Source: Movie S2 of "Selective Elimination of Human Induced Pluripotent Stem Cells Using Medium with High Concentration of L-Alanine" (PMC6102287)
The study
The authors expose cultured human cells, undifferentiated induced pluripotent stem cells (hiPSCs) and differentiated cells, to medium supplemented with a high concentration of the amino acid L-alanine, then put them back in normal medium and test how the cells respond.

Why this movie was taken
It is one of four movies following hiPSCs through the medium changes, into L-alanine medium and back to normal medium, at 37 °C or 4 °C. This one covers the change back to normal medium at 37 °C. The cells are 201B7 hiPSCs, previously held for 2 h in medium with 1.2 mol/L L-alanine. Single panel, transmitted-light view that looks like phase contrast; no fluorescent marker is mentioned for this movie, so colour tints should not be read as a label. The clock at top left runs from 00:00 to 01:19; its units are not stated, but are probably minutes:seconds. Printed scale bar 100 µm. The exact moment of the medium change relative to the clock is not stated.

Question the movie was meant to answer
Does the appearance of the hiPSCs change when L-alanine medium is replaced with normal medium at 37 °C, and if so how, when and in which cells?

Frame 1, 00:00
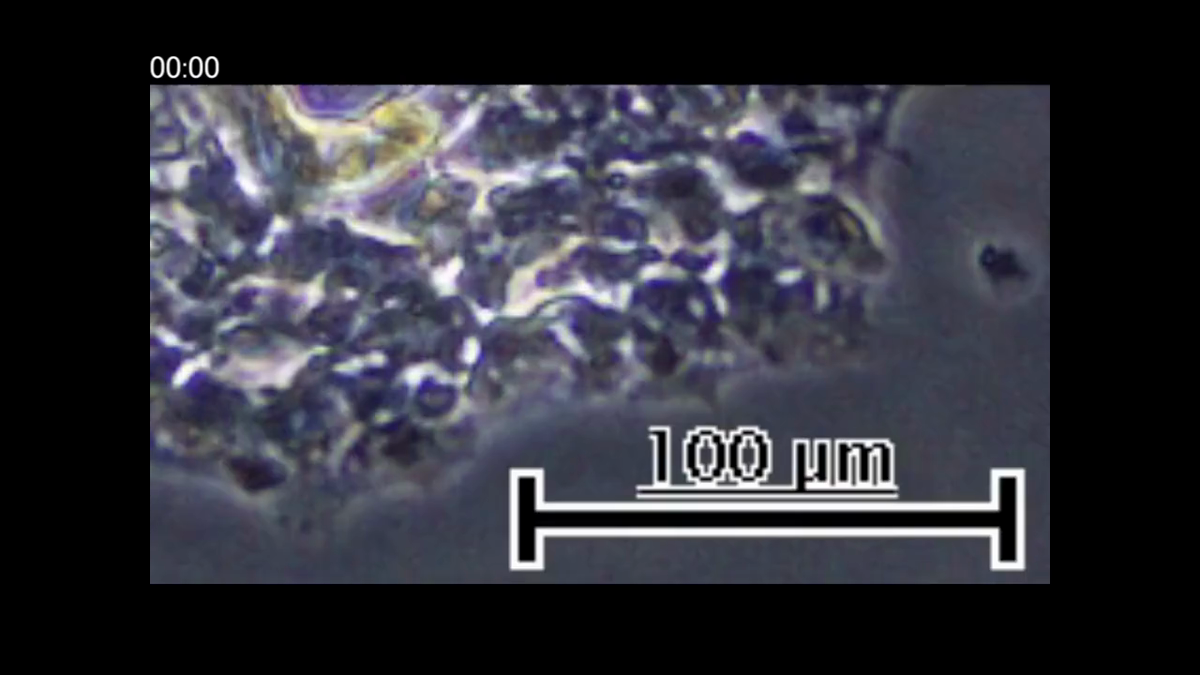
Human iPSCs grow as a compact epithelial colony, normally held together by E-cadherin junctions and anchored to the substrate by integrins. Water crosses their membranes quickly, so cell volume follows the balance of solutes inside and outside; ion channels, pumps and amino acid transporters adjust that balance more slowly. For 2 h these cells have sat in 1.2 mol/L L-alanine, a strongly hyperosmotic load that first draws water out. Alanine is also a substrate of neutral amino acid transporters such as SNAT2 and the ASCT family, so the cells have probably accumulated it. Returning them to normal medium tests that: retained alanine would pull water in, and the cells must release solute, for example through volume-regulated anion channels, or swell and perhaps rupture.

At the start the colony is still attached with a continuous outer margin, but its cells look condensed: their bodies are dark and irregular, as expected of dense cytoplasm in phase contrast, and bright seams and gaps separate many of them, suggesting they have pulled apart while staying partly connected. A thick, refractile mass within the colony is probably piled-up cells. Nothing here shows whether normal medium has already arrived, and a shrunken look alone cannot tell living cells from dying ones.

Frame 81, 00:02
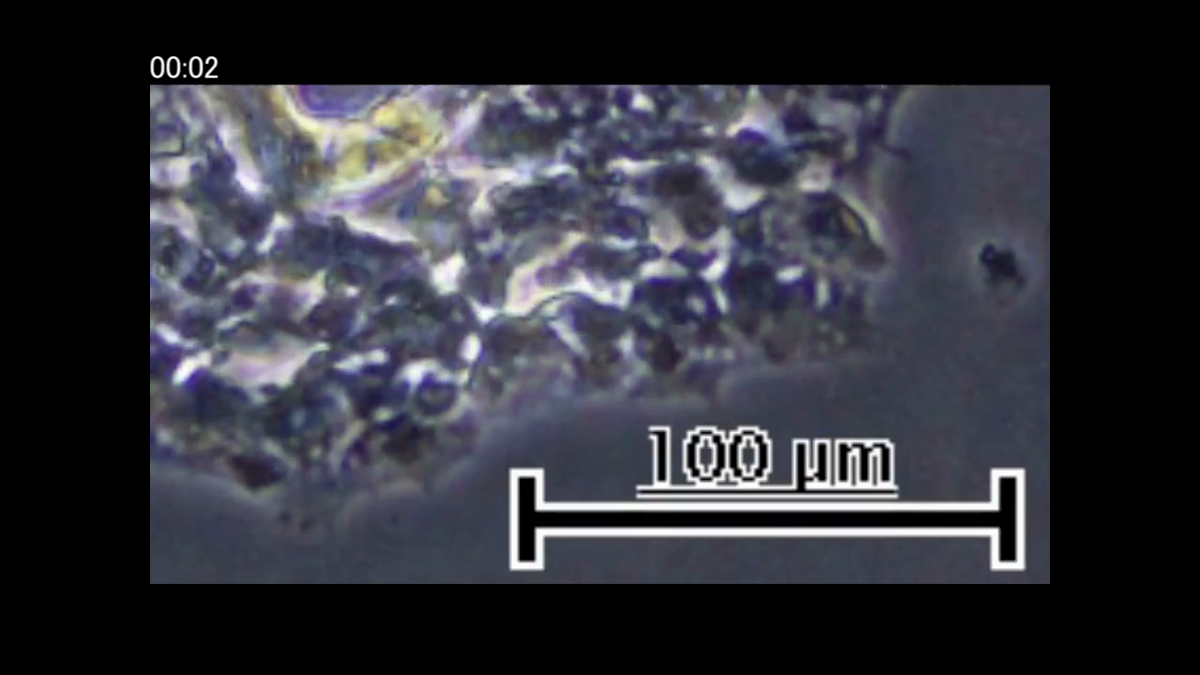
The hiPSCs hold their condensed shape for most of this interval, then change slightly near its end. Several cell bodies look a little paler and more granular, and some bright seams between neighbours dim, most clearly beside the refractile mass. This could be the first water entry: if normal medium has arrived, outside osmolarity falls and water would flow in within seconds, mostly straight through the lipid bilayer and any aquaporins, diluting the cytoplasm and lowering its phase contrast.

That reading is tentative. The halo around the isolated dark body outside the colony also weakens, so a small focus shift or a change in the medium's refractive index could explain much of the difference.

The wide gaps between cells persist and the colony margin has not advanced, so the cells have not measurably regained volume. No cell visibly bursts or detaches, so no osmotic rupture is evident yet.

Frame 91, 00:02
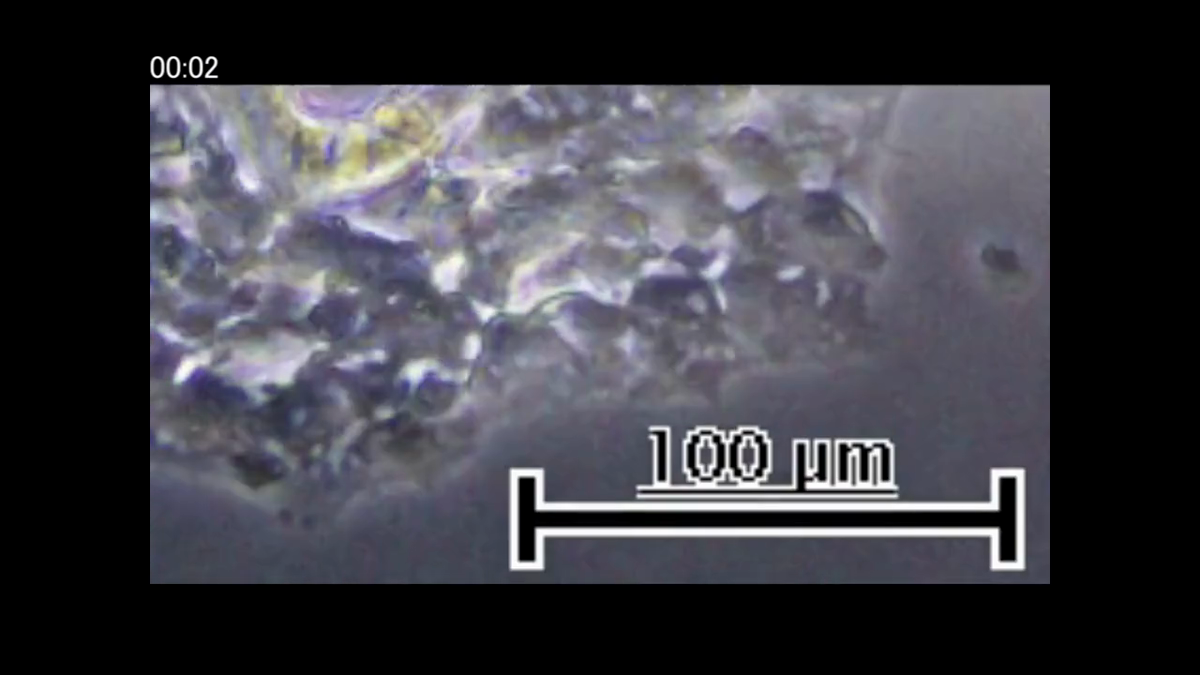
Within the same clock second, hiPSCs on the colony's outer flank, nearest the isolated body, lose much of their dark, dense look, while those on the opposite side stay condensed. This lopsided pattern suggests that normal medium is arriving from the open side. Those cells would meet the drop in osmolarity first, and water would flow in and dilute their cytoplasm.

Paling is not yet proof of swelling. The cell-free medium also brightens on that side and the isolated body, perhaps debris, fades too, so mixing medium or a disturbed meniscus is probably bending the light. Still, simply replacing dense alanine solution with thinner medium should make unchanged cells stand out more, and several bright slits between the paling cells stay sharp, so some real dilution remains plausible.

The slits, larger gaps and colony margin keep their positions. The cells have therefore not visibly expanded, closed ranks or detached, and any water uptake is still at an early stage.

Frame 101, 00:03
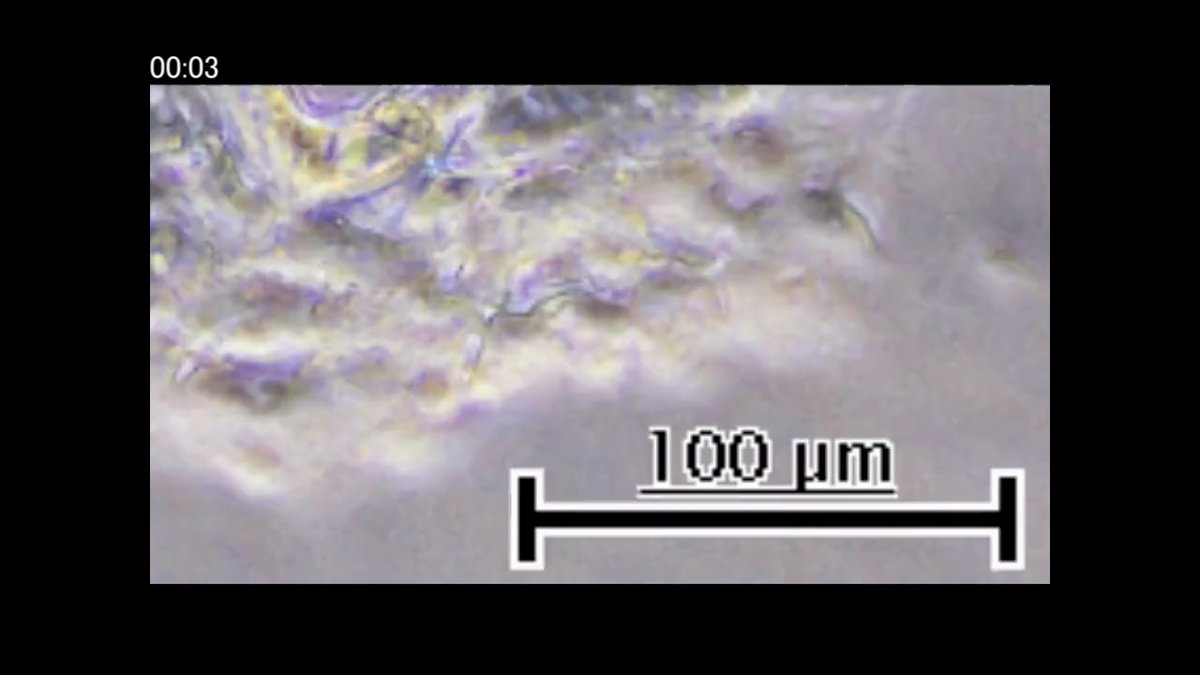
The colony is probably now meeting the main inflow of normal medium, but its cells' own volume response cannot yet be read. The cells lose their dark look almost everywhere between two successive captured images, about a quarter of a second apart. Water entry should instead develop gradually over seconds or longer. The cell-free medium more than doubles in brightness and the isolated body fades and blurs too, so liquid exchange is probably disturbing phase contrast and focus. This also weakens my earlier reading of paling on the outer flank as real dilution.

The curved seam, the refractile mass and the isolated body keep their places, so the colony has stayed attached through the disturbance. If exchange is complete, outside osmolarity has dropped roughly fivefold, and water should be entering, with any retained alanine adding to the pull. The blurred margin and hidden gaps show neither swelling nor closure, and no rupture can be identified.

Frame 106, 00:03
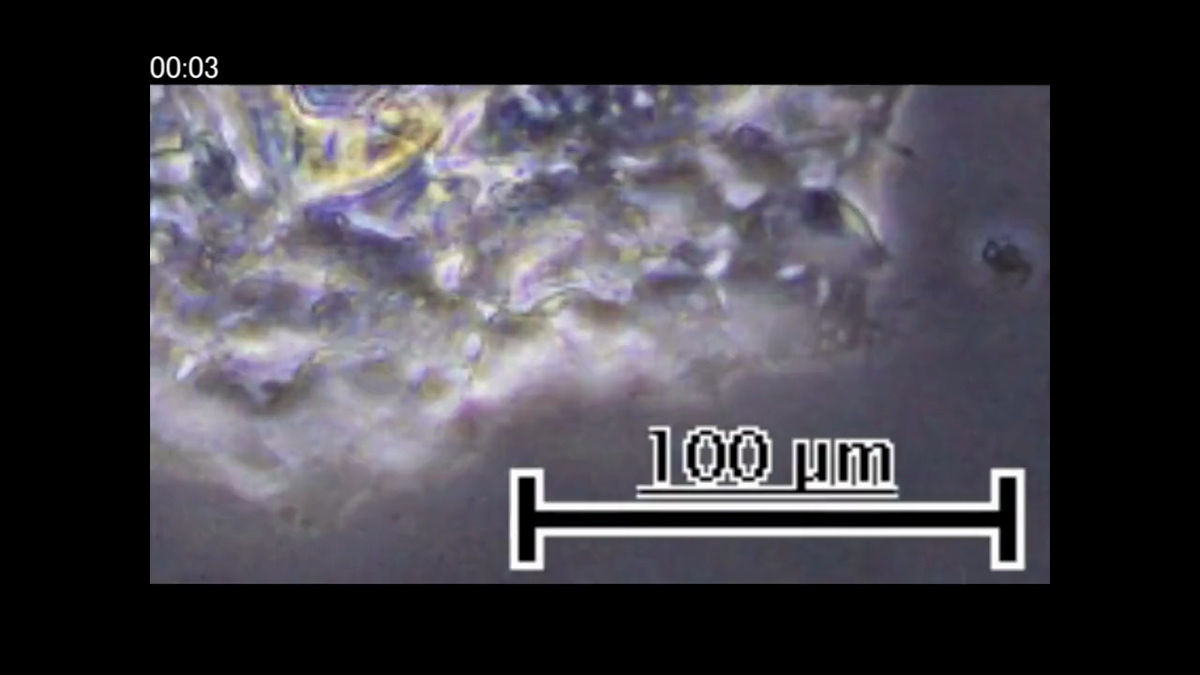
The colony comes through the fluid disturbance attached, and the sudden fading proves mainly optical. Cell bodies regain contrast in the interior and on the flank nearest the isolated body, the isolated body sharpens and the cell-free medium returns almost to its starting darkness, all within one captured image. Cells could not swell and shrink that fast.

The recovery is uneven. The outer rim toward the opposite flank stays a low-contrast, hazy band, probably because mixing fluid still bends the light there, so it cannot be read as hydration. The granular patch at the flank nearest the isolated body is the same speckled cytoplasm that was there before the disturbance, so those cells have kept their condensed texture and show no new sign of dilution.

The isolated body does not recover its full darkness. A lasting change in such an inert-looking object would fit a change in the medium around it. The margin shows no clear advance beyond what the blur could hide. Several bright slits between cells remain, and no cell is seen to burst or detach.

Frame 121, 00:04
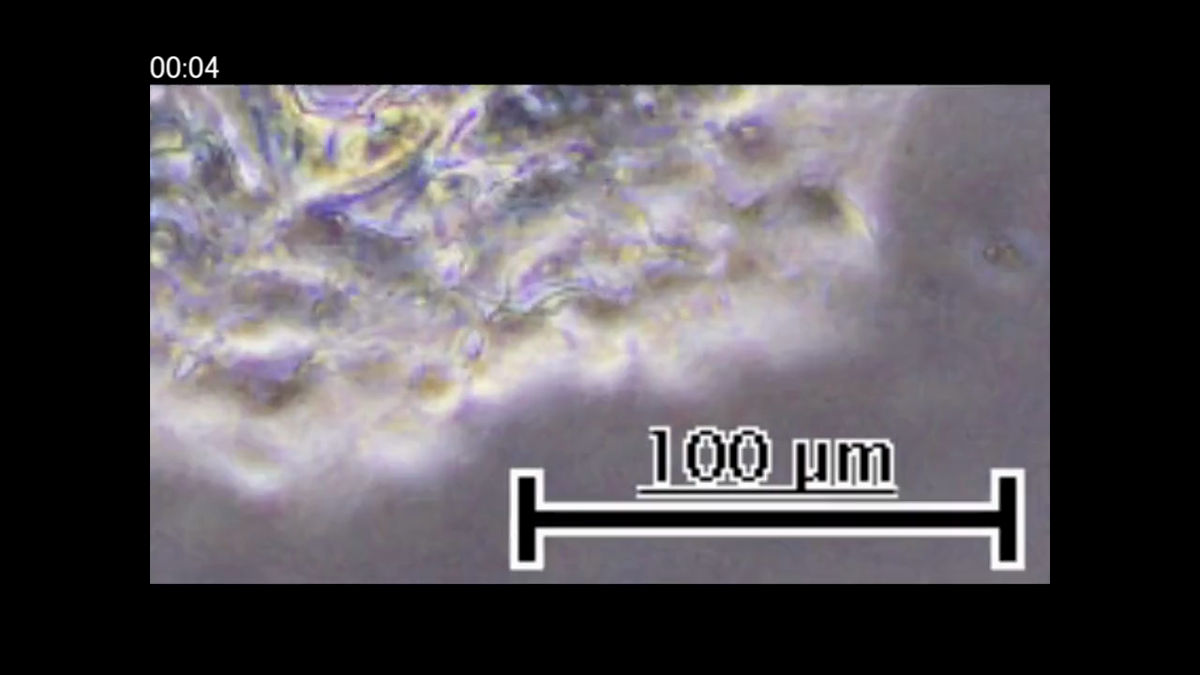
The hiPSCs are probably still adjusting to the medium exchange, with water entry expected under the lower osmolarity, but the renewed paling cannot be credited to swelling. The flank and interior cells that had just regained dark bodies lose them again within a fraction of a second, and the cell-free medium brightens and the isolated body fades with them, so a second pulse of fluid mixing or a focus change affects both. Cells around the thick refractile mass keep more of their detail, as they might if focus now lies above the thin rim.

The slits between the flank cells fade from view, which swollen neighbours pressing together would also produce, but so would blur.

The curved seam and refractile mass hold position, so the colony stays anchored. The hazy margin shows no measurable advance, and no rupture can be identified.

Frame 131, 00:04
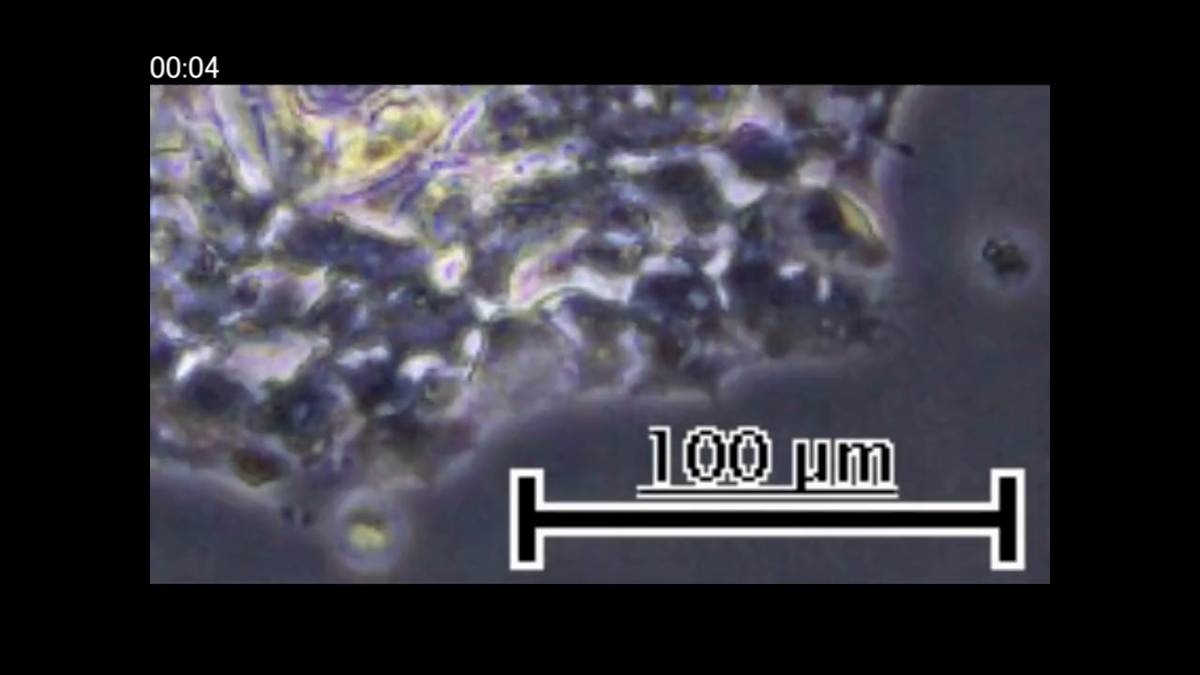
Most hiPSCs are still dark and separated, so there is no colony-wide expansion yet, but they have not returned quite to their earlier state. Dark cell bodies and bright gaps return across the colony within a fraction of a second, too fast for cells to lose water again and pull apart, and the cell-free medium is back to its starting darkness. The preceding fade was therefore optical. Compared with before the disturbance, however, many cells have lost fine creases and speckles, as early rehydration would smooth them; a small focus change may contribute.

The clearest difference is a patch at the margin, below the curved seam. It was dark and crossed by bright slits before the exchange and is now translucent, so this cell has probably begun to dilute.

The wide gaps remain open and the colony keeps a continuous margin. A round, haloed body now lies just outside it, perhaps a loosened cell or drifting debris. Its arrival was not visible, so it does not show detachment or rupture.

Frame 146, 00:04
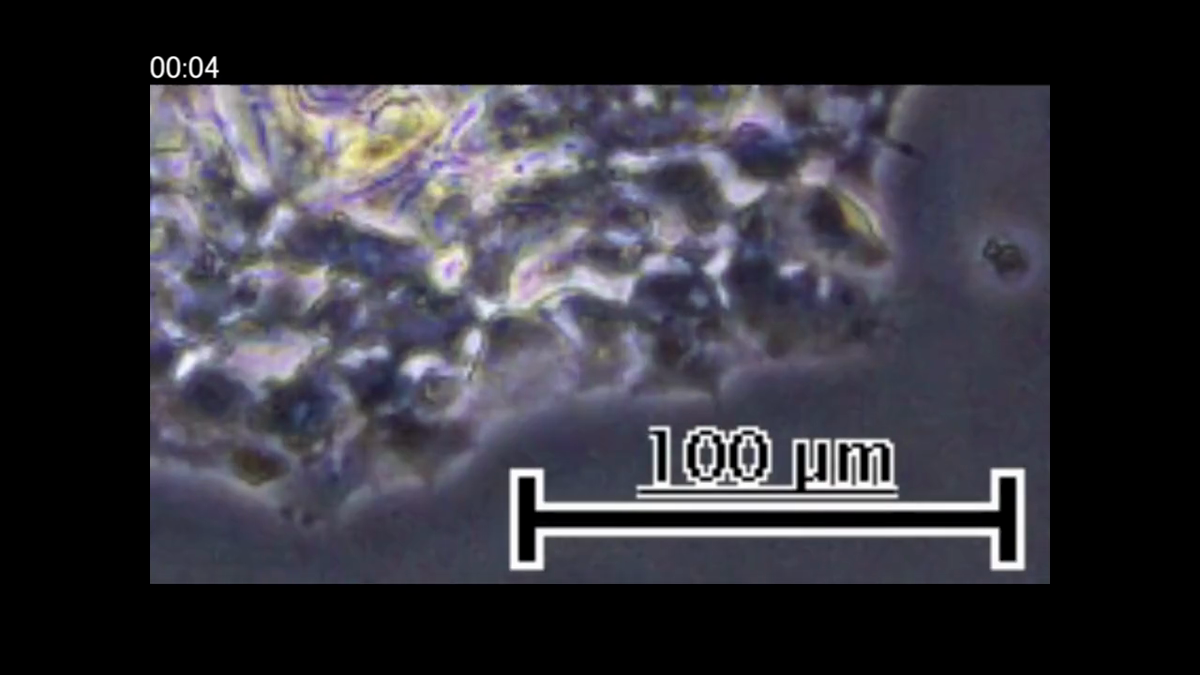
The hiPSCs are now probably bathed in normal medium, yet most remain condensed and attached. The round, haloed body beside the margin is gone by the next captured image, so it was probably a loose cell or debris carried off by flow. The isolated body stays put, probably stuck to the dish, but it is now paler in its centre than before the disturbance. In the companion movie of the change into alanine, a similar isolated body changes the opposite way, so this probably reports the lower refractive index of the new medium and places the exchange at about 00:03 to 00:04.

The margin where the round body lay is continuous, with no gap, which argues against a cell having just torn free there or burst.

The translucent patch below the curved seam blurs briefly, then regains the outline it had just before, without enlarging. It stays paler than it was in alanine medium, so it has probably taken up some water without yet spreading. Dark cell bodies and open gaps persist elsewhere, so too little water has entered over this very short interval to produce visible expansion.

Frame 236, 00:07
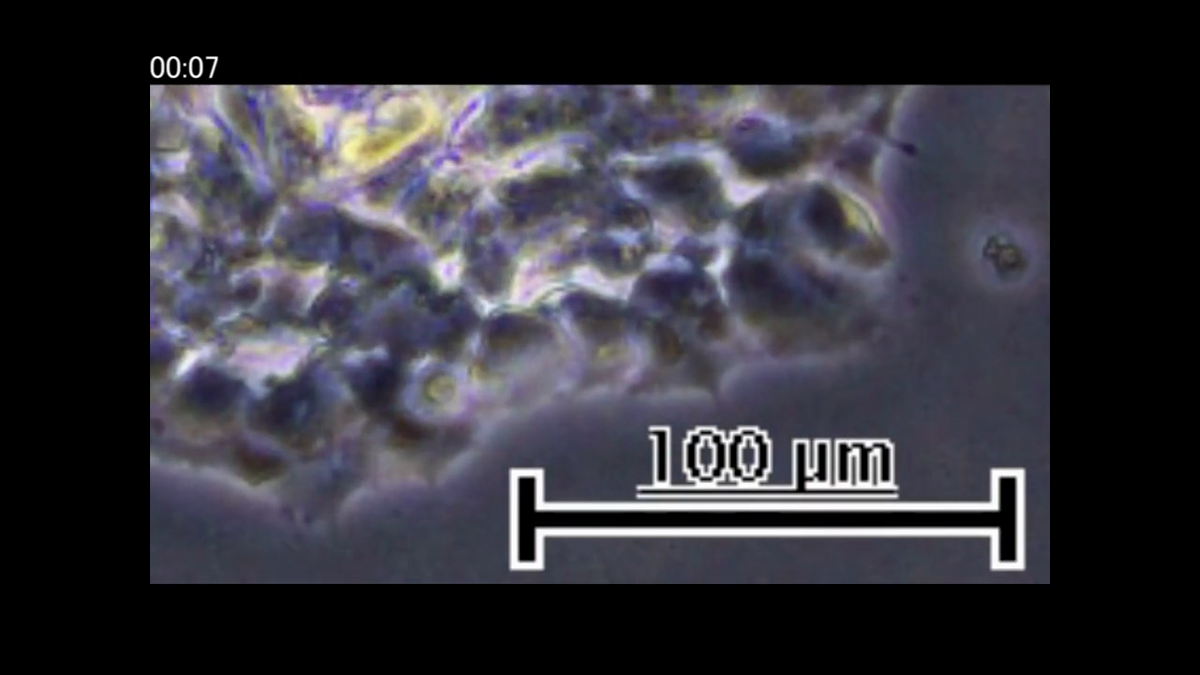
The hiPSCs are now taking up water and regaining volume, the first colony-wide change here that behaves like a cellular response. Over about three clock seconds, irregular dark bodies become smoother and rounder, and many narrow slits between them shrink or disappear. The change is gradual and does not reverse, while the cell-free medium and isolated body stay nearly constant, so optical disturbance is a poor explanation.

The whole colony responds. The interior beside and below the refractile mass changes most, and the long seam there loses about a third of its bright area. The flank cells nearest the isolated body lose two short slits within about a second and a half and go from creased clumps to broad domes, and a small rounded body beside the translucent patch swells and clears. Membranes had probably been folded during shrinkage, so incoming water can unfold them with little stretching. Retained alanine may add to the osmotic pull, but simple rehydration would look similar.

The larger gaps remain open and the margin barely moves, so cells probably expand upward and into neighbouring spaces while substrate anchors hold. No rupture or detachment is visible.

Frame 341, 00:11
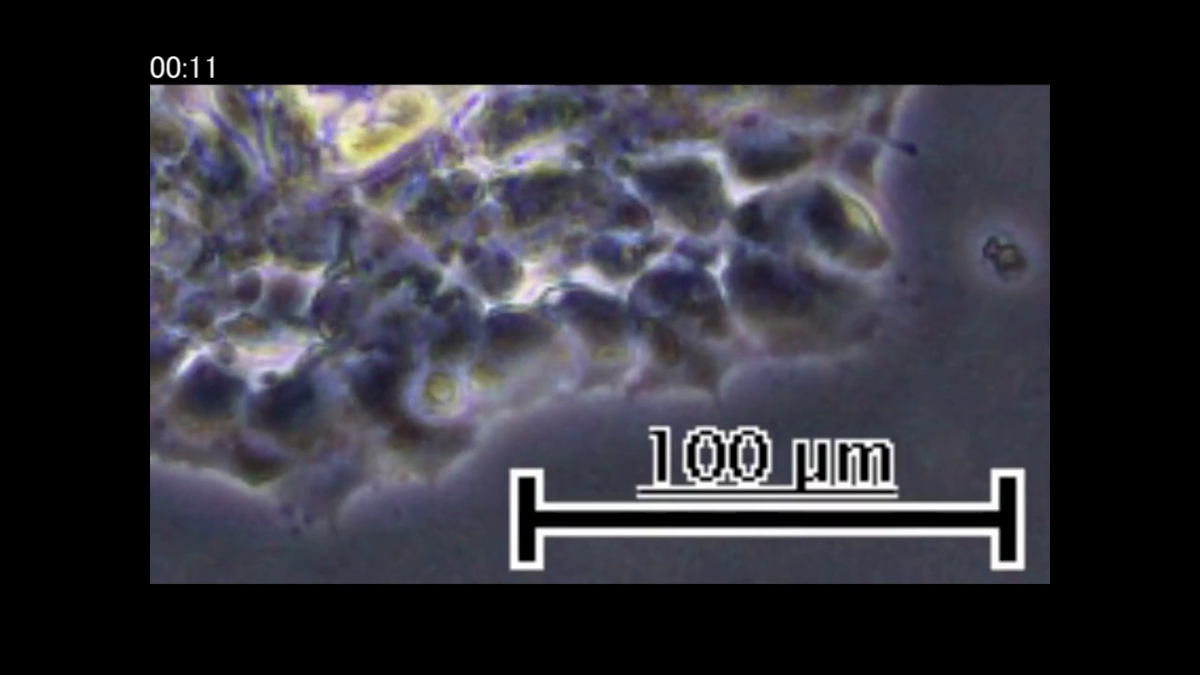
The hiPSCs keep swelling, and some now appear to bleb. The change is gradual, with the medium and the isolated body steady, which supports water entry over an optical cause. It remains strongest in the interior below the refractile mass: the long seam there loses about half of its remaining bright area and breaks up as the cells on either side bulge toward each other, and a bright junction gap at its end shrinks. Crowded cells have little free space between them, so even modest swelling would close a narrow seam early.

Small, smooth spheres appear along the seam and at the edge of an open gap, and persist once formed. They are probably blebs: rising internal pressure or a weakened actin cortex lets membrane detach and balloon outward, mostly at free surfaces without a neighbour pressing back. Small rounded cells could look similar, and blebbing alone does not show death.

The outer margin barely moves and the larger gaps narrow without closing, so anchorage still holds. No cell clearly ruptures.

